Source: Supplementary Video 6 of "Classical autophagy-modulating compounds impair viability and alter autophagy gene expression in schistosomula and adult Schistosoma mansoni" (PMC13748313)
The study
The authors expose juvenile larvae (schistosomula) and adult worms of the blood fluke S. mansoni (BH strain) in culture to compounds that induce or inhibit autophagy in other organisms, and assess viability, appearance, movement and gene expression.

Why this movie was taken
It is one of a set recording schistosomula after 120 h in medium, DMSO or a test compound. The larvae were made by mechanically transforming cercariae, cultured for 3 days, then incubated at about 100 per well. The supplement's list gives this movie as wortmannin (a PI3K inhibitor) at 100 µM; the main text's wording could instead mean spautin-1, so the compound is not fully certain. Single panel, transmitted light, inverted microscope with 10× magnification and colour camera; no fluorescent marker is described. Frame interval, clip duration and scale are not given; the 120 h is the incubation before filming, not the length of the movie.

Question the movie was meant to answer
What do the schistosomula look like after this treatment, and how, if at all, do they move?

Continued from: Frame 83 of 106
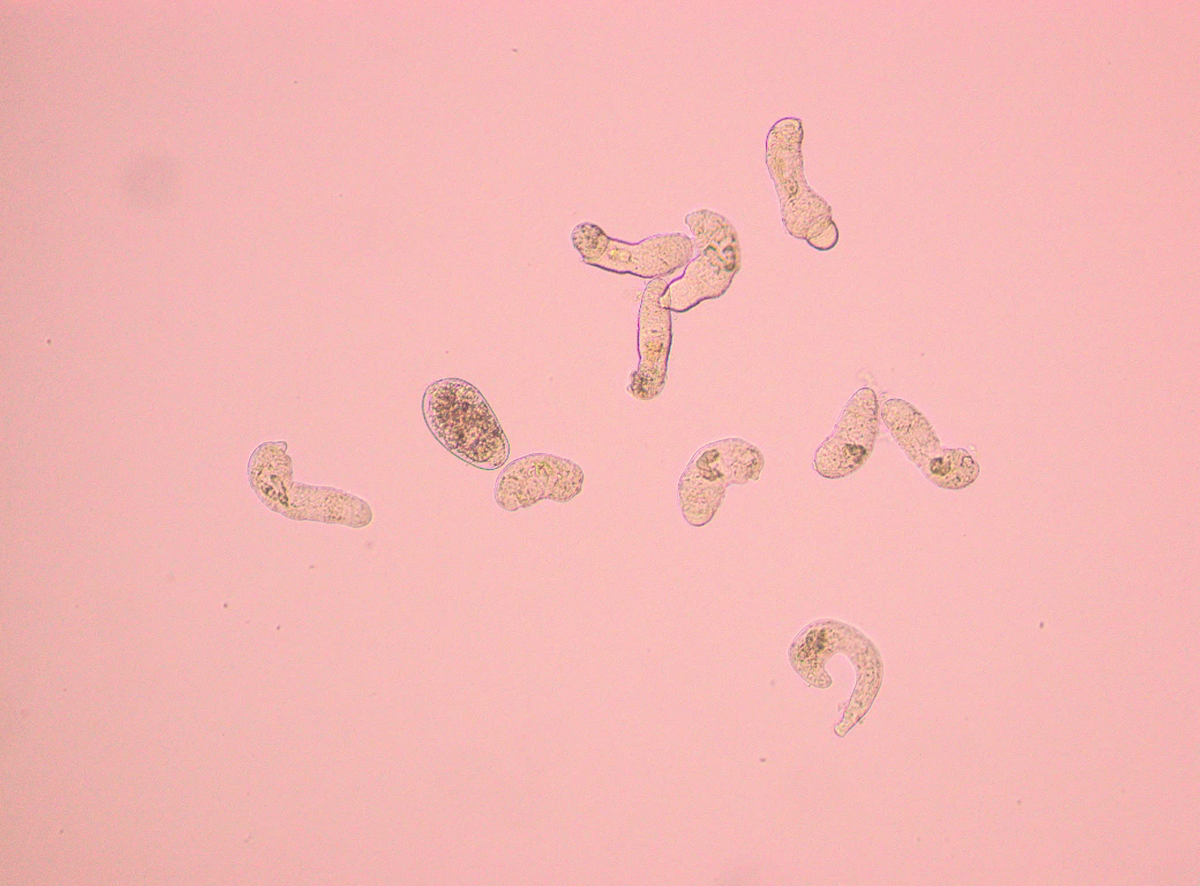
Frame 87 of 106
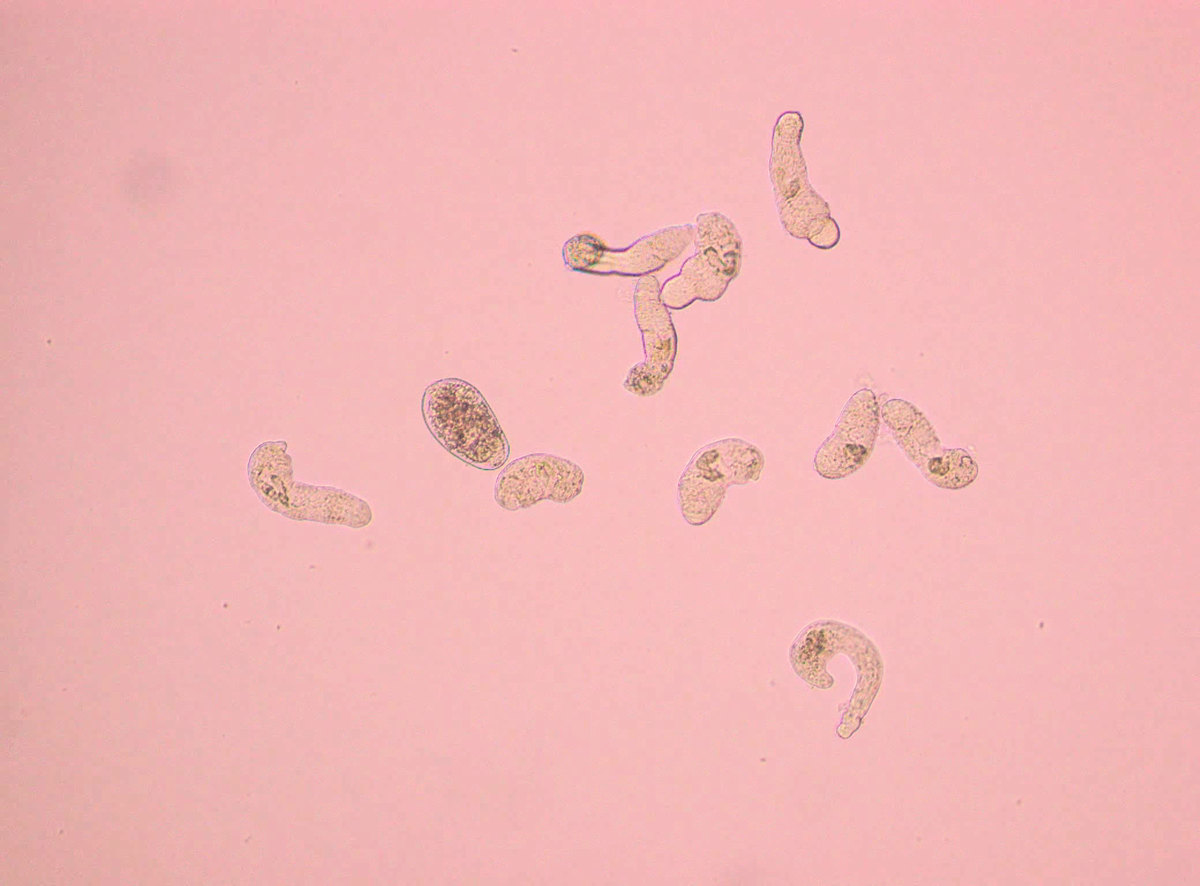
The J-shaped larva starts a second elongation, showing that it can repeat its stretch-and-retract cycle. Its neck thins and lengthens again, the knob swings outward and rounds up, and the opposite end slims to a taper, so circular muscle is probably squeezing most of the body. The knob also gains a dark, fringed rim late on, suggesting it lifts out of focus and that some of the movement is vertical.

The oval larva reverses its reach: its thin wedge draws back into a rounded lobe and no longer overlaps the straight larva, while the waist behind it deepens. Longitudinal muscle probably retracts the tip as circular muscle holds the waist. The straight larva bends its dark end into a shallow hook, making its own contraction more convincing.

The tapered larva narrows and extends its far end, while its bulb bulges out again as the collar smooths. This weakens the earlier case against a bleb, since body pressure could refill one. The dark granular larva stays inert, and none crawls.

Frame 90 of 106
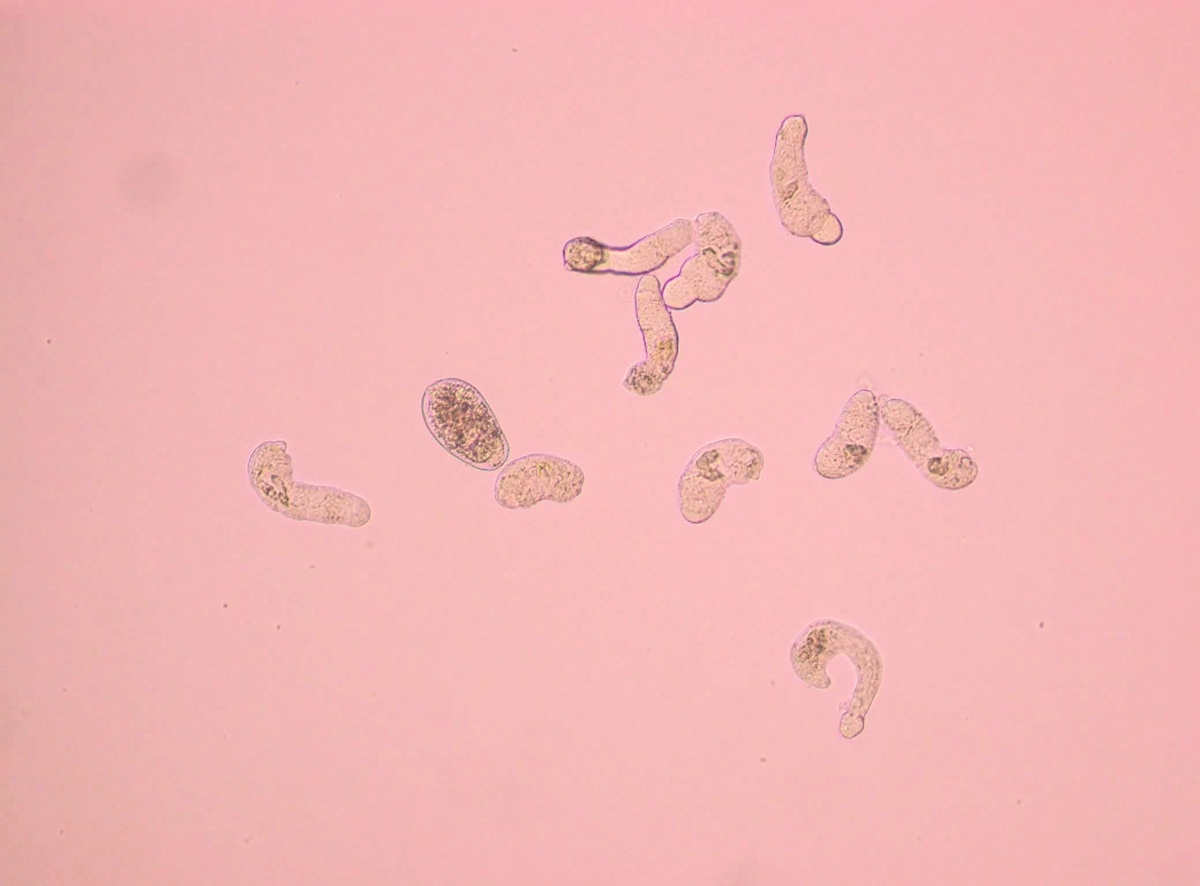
The ring-shaped larva shapes the tip of its extended reach into a small rounded knob with a narrow neck behind it, while its gut-bearing part and curl stay in place. Circular muscle just behind the tip probably tightens and pushes soft tissue into the end. This resembles the bulb of the tapered larva on a smaller scale, so a muscular or sucker-bearing end is plausible in both animals, although neither image excludes a tegumental bleb.

The tapered larva shortens slightly, its far end drawing in and turning blunter, as the collar around its bulb sharpens again. Longitudinal shortening with a local circular squeeze would fit. The J-shaped larva keeps its thin neck, but the fringed rim of its knob fades and leaves a sharp dark collar, suggesting the knob has tilted back toward focus and its elongation has paused.

The oval and straight larvae shift only slightly. The others largely hold, the dark granular one stays inert, and none crawls.

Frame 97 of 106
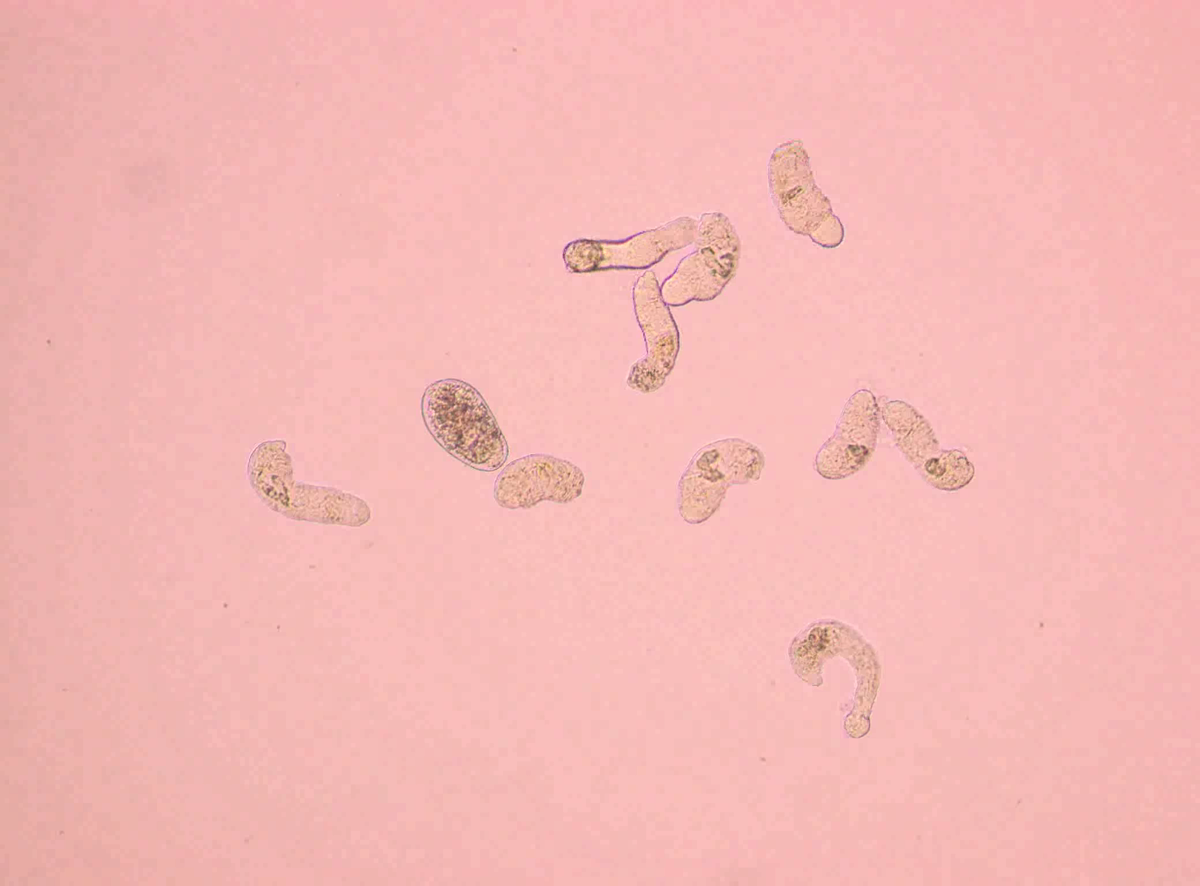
The tapered larva shortens markedly, the main action of this interval. Its far end draws in steadily toward the bulb while the body thickens, and its small gut outline turns from oblique to a compact bar lying across the body. Longitudinal muscle on both sides probably contracts as circular muscle relaxes, compressing the gut lengthwise. This reverses its earlier extension, so this larva too alternates between the two muscle actions. The bulb stays in place and barely changes size; widening of the body could absorb the pressure, so a tegumental bleb is still not excluded.

The oval larva softens its waist and its gut outline shifts slightly, probably as circular muscle there relaxes, while the straight larva's upper end tapers a little. The J-shaped larva keeps its elongated form as the dark collar behind its knob fades, mostly a return toward focus. The ring-shaped larva swings its knobbed tip slightly outward. The others hold, the dark granular one stays inert, and none crawls.

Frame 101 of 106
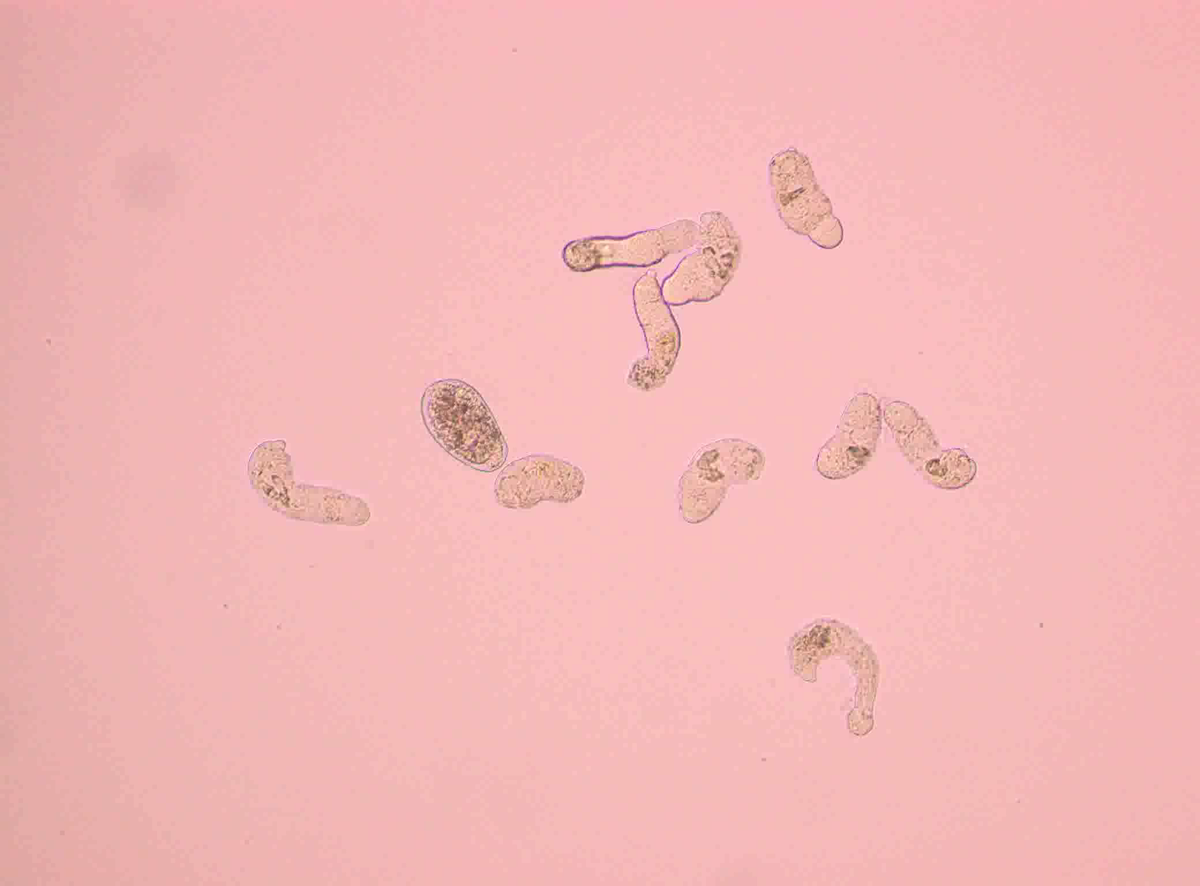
The tapered larva is finishing its shortening. Its far end draws in a little more toward the bulb, a shallow waist appears along the body, and its gut bar turns closer to straight across. Longitudinal muscle probably remains contracted, with weak circular tension at the waist. The bulb keeps its size and place as the body shortens. A stiff muscular end would behave this way, but so would a stable tegumental bleb, so its identity stays open.

The straight larva in the cluster draws its upper end into a small nipple-like tip, probably by local circular squeezing, which adds to the evidence that it moves by itself. The kidney-shaped larva pulls back slightly from the particles, and the ring-shaped larva swings its knob outward a little further.

The J-shaped larva holds its elongation and the oval one barely shifts. The bent and barrel-shaped animals stay quiet, the dark granular one is inert, and none crawls. Contractility persists at a low, local level.

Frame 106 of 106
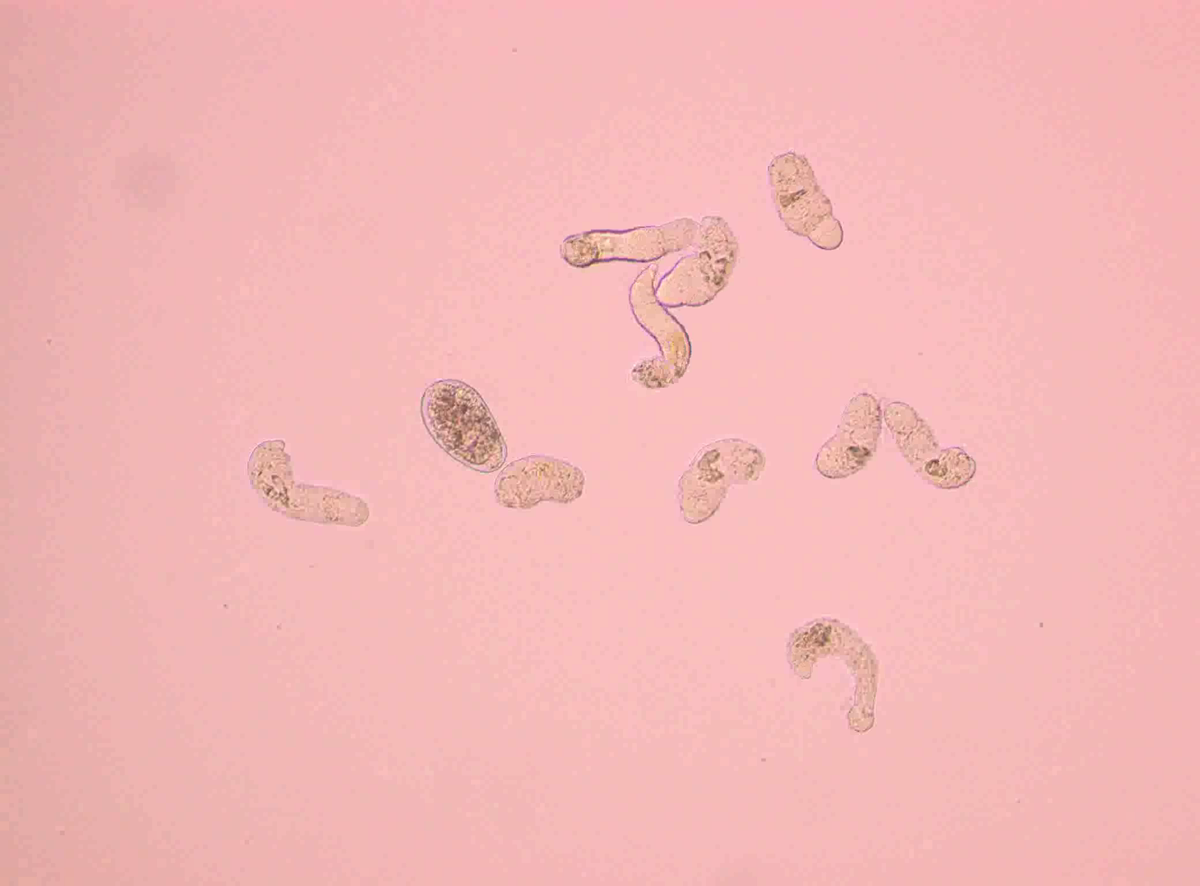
The straight larva in the cluster now bends into an S, which settles that it moves by its own muscle. Its upper end draws out into a thin, curved point while its midbody bows outward and its dark lower end swings into a hook, progressing steadily over the interval. The two opposite bends need longitudinal muscle shortening on different sides at different levels, probably with circular muscle squeezing the tip thinner; a push from the oval larva, which shifts only slightly, would hardly produce both.

The tapered larva shortens marginally more, with its bulb unchanged and still unidentified. The ring-shaped larva opens its curl a little further at both ends. The J-shaped larva stays elongated, and the others hold.

By the end of the movie, most larvae have intact outlines and several have stretched, bent and retracted, so 120 h of treatment has not abolished contractility. Movement stays in place, without crawling, but larvae in the study's medium and DMSO control movies also mostly stretch and bend where they lie, so staying in place is not evidence of a drug effect. The dark granular animal has turned by about 8° and shifted slightly over the whole movie as a rigid body, its granules keeping their pattern; the neighbouring barrel-shaped larva probably nudged it, and it is probably dead.

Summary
Schistosomula change shape by pitting circular muscle, which squeezes the soft body longer, against the longitudinal muscle beneath it (layers described in PMC9062357), which shortens or bends it. After 120 h of treatment, ten of eleven larvae are translucent with continuous outlines. Time is given in frames because the interval is unknown.

The J-shaped and slender larvae move first (frames 1–5). The tapered larva clenches a hook by frame 17, straightens by frame 83 and shortens by about a quarter between frames 87 and 106. The bent larva shortens by about a quarter between frames 1 and 63, fastest at frames 17–22. The constricted larva lengthens by about 40% at frames 39–43, then retracts by frame 63. The J-shaped larva unfolds from about frame 28, elongates by frame 50, retracts by frame 63 and extends again by frame 87. The ring-shaped larva uncurls, almost recloses at frame 35, reopens and reaches outward at frames 78–83. The oval larva elongates at frame 78, and the straight one bends into an S by frame 106. The gut contents reshape with the bodies, probably under body-wall pressure. The dark granular larva shows no contraction; it only pivots by about 8° as a rigid body.

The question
The movie answers this largely. Most larvae keep their form and contractility survives: nine of eleven stretch, bend or retract, best seen at frames 17–22, 43–50, 63, 78–83 and 106. The barrel-shaped larva bows and lengthens very gradually, possibly by weak contraction. The dark granular larva is probably dead, since a dark, granular look is scored as damage in schistosomula assays (PMC11727284), though no viability stain confirms it.

Movement is local and no larva crawls away, but the same is mostly true of the study's control movies. Over 20 frames, larval outlines change by about 20% of their area here, 26% in medium, 18% in DMSO and only 2% with auranofin, where the larvae are granular and motionless. If the movies share a frame interval, this field shows no clear loss of motility relative to controls; with one field per condition, a modest effect could be missed. The spautin-1 movie is crowded with needle-like particles, probably crystals, that are absent here; this shows that the two wells differ, but does not prove the compound. Autophagy itself is not visible.

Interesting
First, the tapered larva carries a clear, rounded end that partly sinks into a collar and bulges again (frames 73–87), then stays the same size as the body shortens (frames 97–106). Medium and DMSO control larvae also form rounded, collared ends, and the cercarial head capsule has its own musculature (PMC9062357), so a normal muscular end is somewhat more likely than a drug-induced tegumental bleb. Its unusual clarity leaves this open; higher magnification with actin and membrane staining would separate them.

Second, larvae are active at different times and pause for long stretches, yet stay in place. Because control larvae do much the same, ordinary resting and poor grip on a bare culture surface are more likely than a treatment effect. Longer timed recordings of treated and control larvae on surfaces that allow grip would test it.

Third, the dark larva keeps a smooth oval outline with a thin clear margin around its granular interior (frames 1–106). A similar dark, motionless oval larva lies in the medium control, so one such animal need not reflect toxicity. Its tissue may have shrunk from an intact surface layer or degenerated inside it. I have low confidence in either; propidium iodide with a tegument stain, or electron microscopy, could show which.

